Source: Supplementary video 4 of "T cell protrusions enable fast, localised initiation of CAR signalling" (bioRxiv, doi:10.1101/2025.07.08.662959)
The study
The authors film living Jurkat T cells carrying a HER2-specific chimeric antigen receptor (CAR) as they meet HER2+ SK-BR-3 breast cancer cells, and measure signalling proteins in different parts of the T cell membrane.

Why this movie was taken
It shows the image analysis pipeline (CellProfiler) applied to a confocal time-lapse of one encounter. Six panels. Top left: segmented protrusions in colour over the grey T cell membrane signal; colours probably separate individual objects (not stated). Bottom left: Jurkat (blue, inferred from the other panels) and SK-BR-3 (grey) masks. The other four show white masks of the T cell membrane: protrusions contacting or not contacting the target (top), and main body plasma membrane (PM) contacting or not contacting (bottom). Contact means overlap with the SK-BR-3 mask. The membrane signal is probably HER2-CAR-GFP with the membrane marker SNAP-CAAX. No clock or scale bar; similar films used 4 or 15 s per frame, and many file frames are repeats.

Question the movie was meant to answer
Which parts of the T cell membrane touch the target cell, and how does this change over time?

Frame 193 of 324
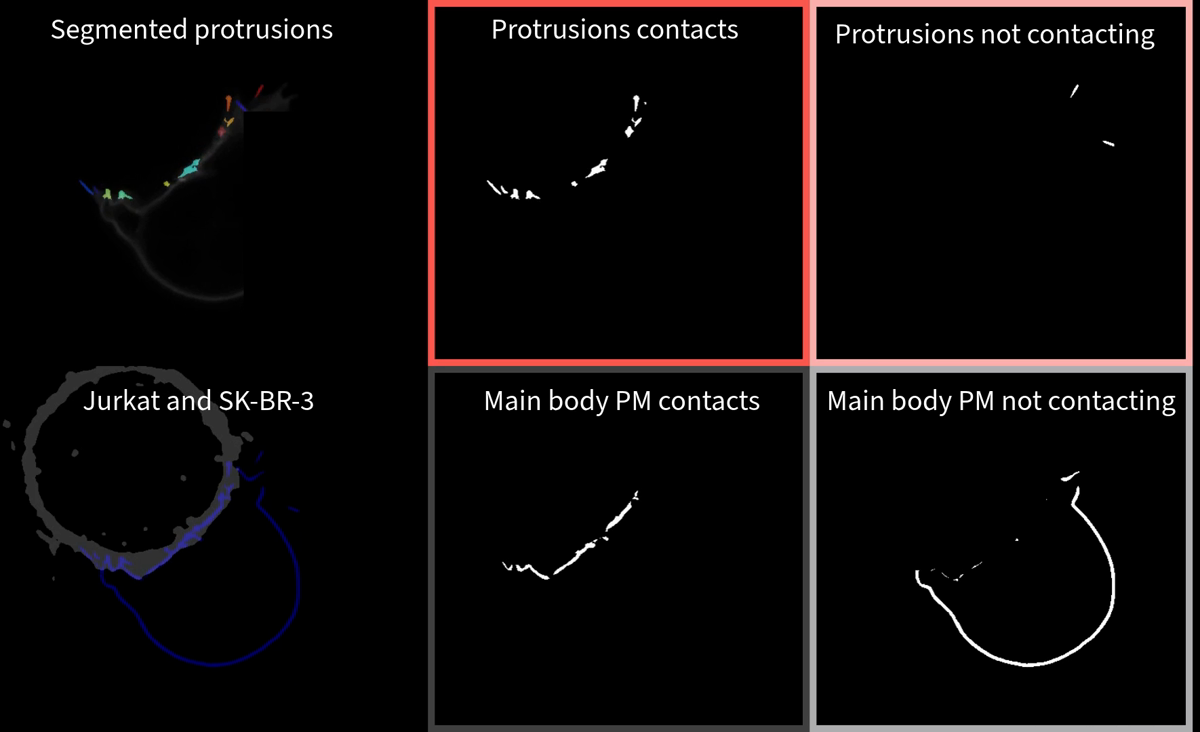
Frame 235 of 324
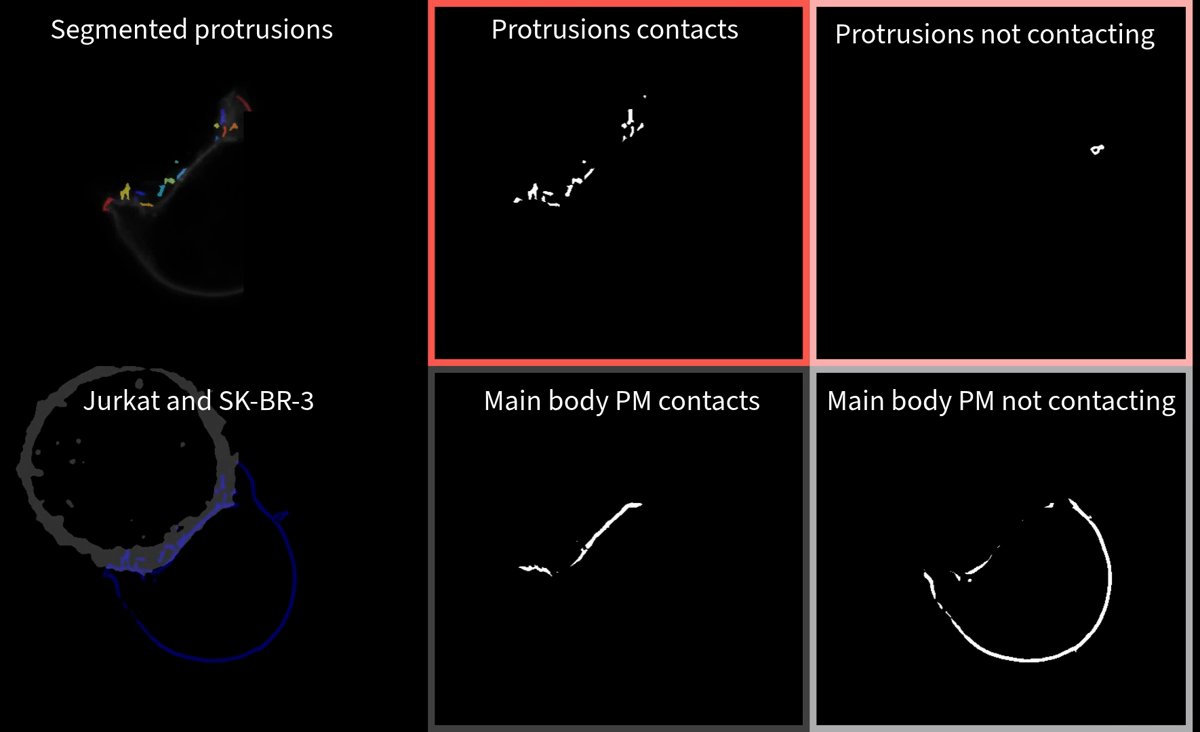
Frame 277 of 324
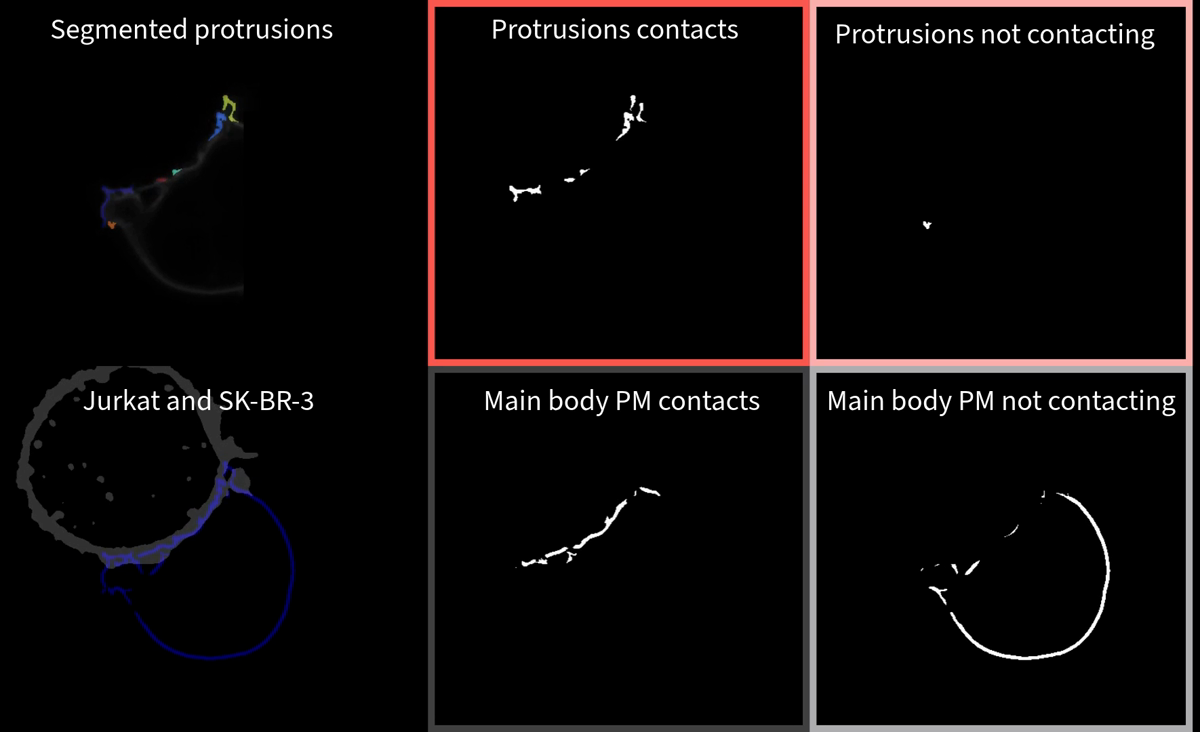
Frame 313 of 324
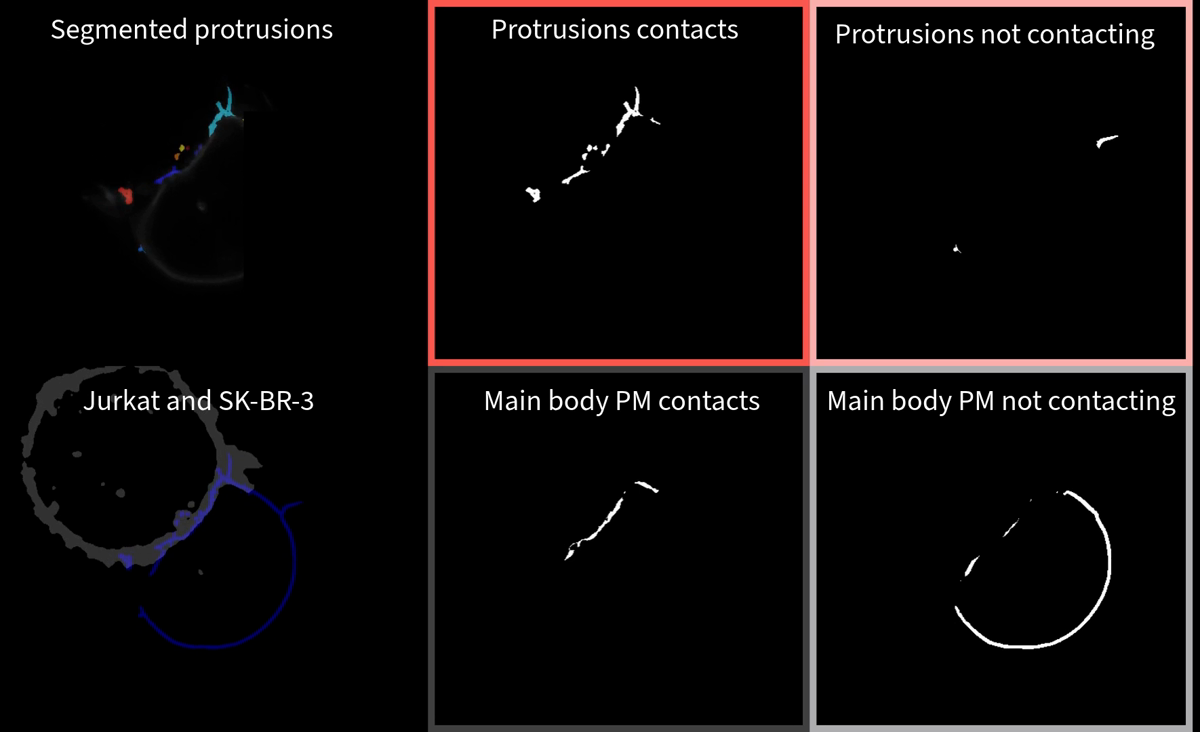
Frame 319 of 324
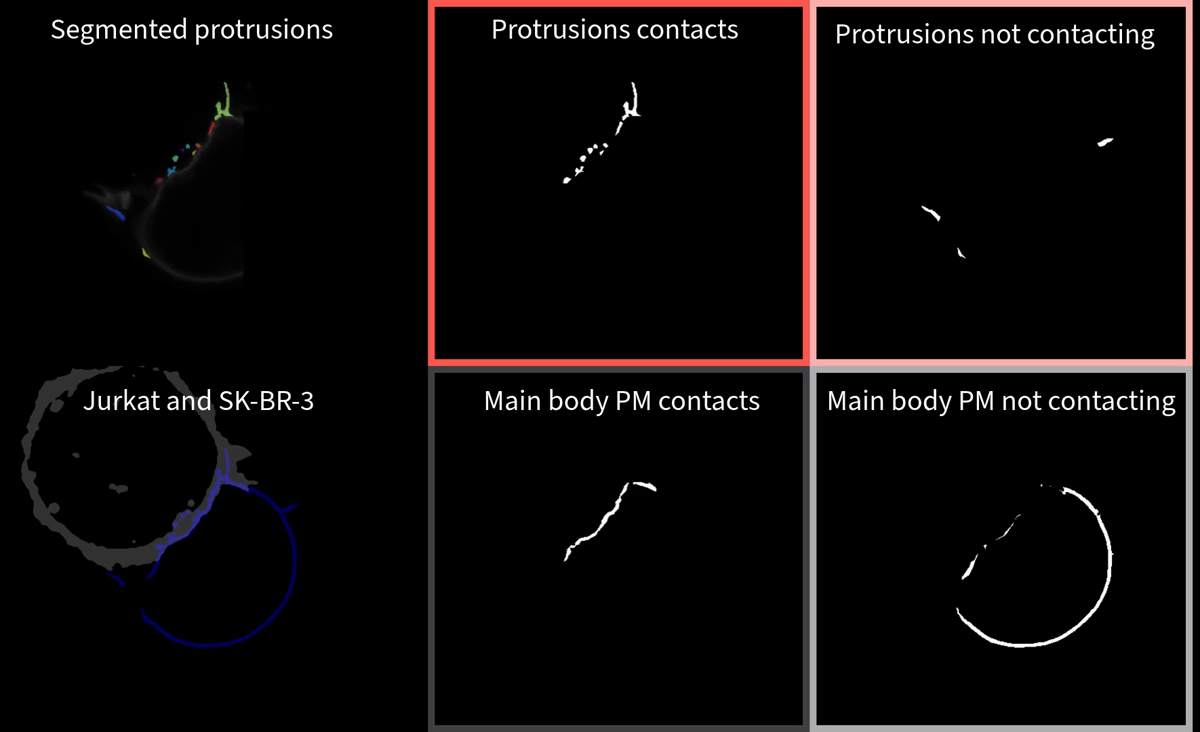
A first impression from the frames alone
T cell membrane stays on the target after the body withdraws. At 300-313 a compact contact patch sits apart from the shortened main-body contact. At 319 the mask drops it, although the membrane image still shows forked membrane there. It could be an adhesive tether joined outside the plane, a surviving piece of lamella, or membrane shed onto the target. Shedding of microvillus-derived particles is established for T cells on antigen-bearing cells. If CAR-bearing membrane is left behind, it would alter receptor number and counts of contacting protrusions.

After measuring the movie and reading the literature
T cell edge sheet clings after body retreats
In this one cell, a patch of T cell membrane that looks left behind on the cancer cell is the tip of a thin sheet that still appears joined to the T cell, and it looks isolated because the segmentation does not draw the dim sheet.

As a CAR T cell settles on its target, the edge of the contact can keep hold after the cell body has moved off. The first reader saw a compact patch of T cell membrane at 300-313 apart from the shortened body contact, and noted that it left the mask at 319 although membrane was still visible. In this one cell both points hold. The patch stays in place for four consecutive acquired images, the body contact edge jumps inward by 24 px as it appears, and forked membrane remains at 322.

'Withdraws' needs care. In 262-291 the body cortex was already off the target here, behind a dark pocket closed by a thin sheet. At 298 that sheet leaves the image and the pocket opens.

No z-stack, bleaching or later footage exists, so physical continuity cannot be proved. What can be tested in the plane favours a join. The lowest signal between patch and body is about 9 grey levels at 291-304, then 6.3, 4.4 and 3.2. Two separate bright objects with the blur measured in the same frames would give 0-1 at most times and 4-5 at 304, below the measured 8.7. The bridge exceeds that in 6 of 6 acquisitions on two lines; two other lines were unusable in some frames. It does dim threefold, and whether it later breaks is unknown. A surviving piece of lamella is the best reading of the reader's three. One of five other movies repeats it, with the sheet unmistakable (video 1). Four do not, and three of those are short.

Why it looks isolated is inferred. The pipeline finds membrane as thin ridges, and a dim, flat sheet is a poor ridge. I did not rerun it. At 319 it redraws the object on the flap's lower edge, just outside the target mask, so membrane overlapping the target drops out of the contact count. This is a caveat for late times, seen in one cell; it does not touch the paper's claims about the first two minutes.

The text, Figs 2 and 7 and the supplementary figures opened do not discuss a retained rim. T cells leaving receptor-bearing membrane on partners is documented, and a rim that stays attached is more ordinary still. One weak lead remains: in video 1, three CAR dots poor in membrane marker lie on the target behind the retreating edge, and no comparable spots were found before contact. Late spots elsewhere, and residual marker at the dots, keep this unproven.

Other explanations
1. Thin tether, mostly out of plane (about 10%). For: the bridge dims progressively. Against: it is tens of pixels broad, not a thread. It could narrow to a tether after the file ends.
2. Membrane shed onto the target by the end (about 3%). For: known T cell biology; weak bridge at 322. Against: bridge above the separate-objects null in 6 of 6 acquisitions; the tip is still changing shape at 322. A later break is untested.
3. Membrane from another T cell or dye transfer (under 2%). Against: traced from the same rim.
4. Mask artefact only (under 5% as a full account). The isolation and the loss at 319 are mask effects, but adherent membrane is really in the grey image.

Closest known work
Nearest: PMC6128830 (opened, passages; Nat Commun 2018): T cells leave TCR-bearing microvillus particles on antigen-bearing cells, seen live. Same: T cell membrane held on the partner while the cell moves. Differs: it separates there; here it appears still joined.
PMC10205730 (opened, passages; 2023): TCR shedding by trogocytic molting of microvilli; same difference.
PMC7614748 (opened, passages; Science): activated TCRs shed in ectosomes at the synapse and taken up by targets; nearest to the CAR dots of video 1.
PMC7049817 (abstract seen, not opened): cytoskeletal tension maintains synapse symmetry.
PMC10652537 (abstract seen, not opened): trogocytosis in CAR cells.
Left as new: little. One example of an attached rim sheet in a CAR contact, and a late-time caveat for this pipeline, in one cell. The literature search was limited to six queries.

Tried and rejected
Patch already separate: tested with free-cortex halos and a summed-halo null; rejected in 6 of 6 acquisitions on two lines. The other two lines failed in some earlier frames (null 22 where the line met the body at zero distance; null 10.9 and 49.9 where it started near colour overlay) and are not counted there.
My earlier doubt that the 322 bridge might be only two summed halos: tested, not supported (3.1 and 3.7 against 0.0).
Neighbourhood cut as cause of the loss at 319: rejected for the inner arm.
Bleed-through for the CAR dots: not supported before contact, but late spots elsewhere limit specificity.
Repeated frames: accounted for. Patch brightness over time not used, because colour overlays inflate it.

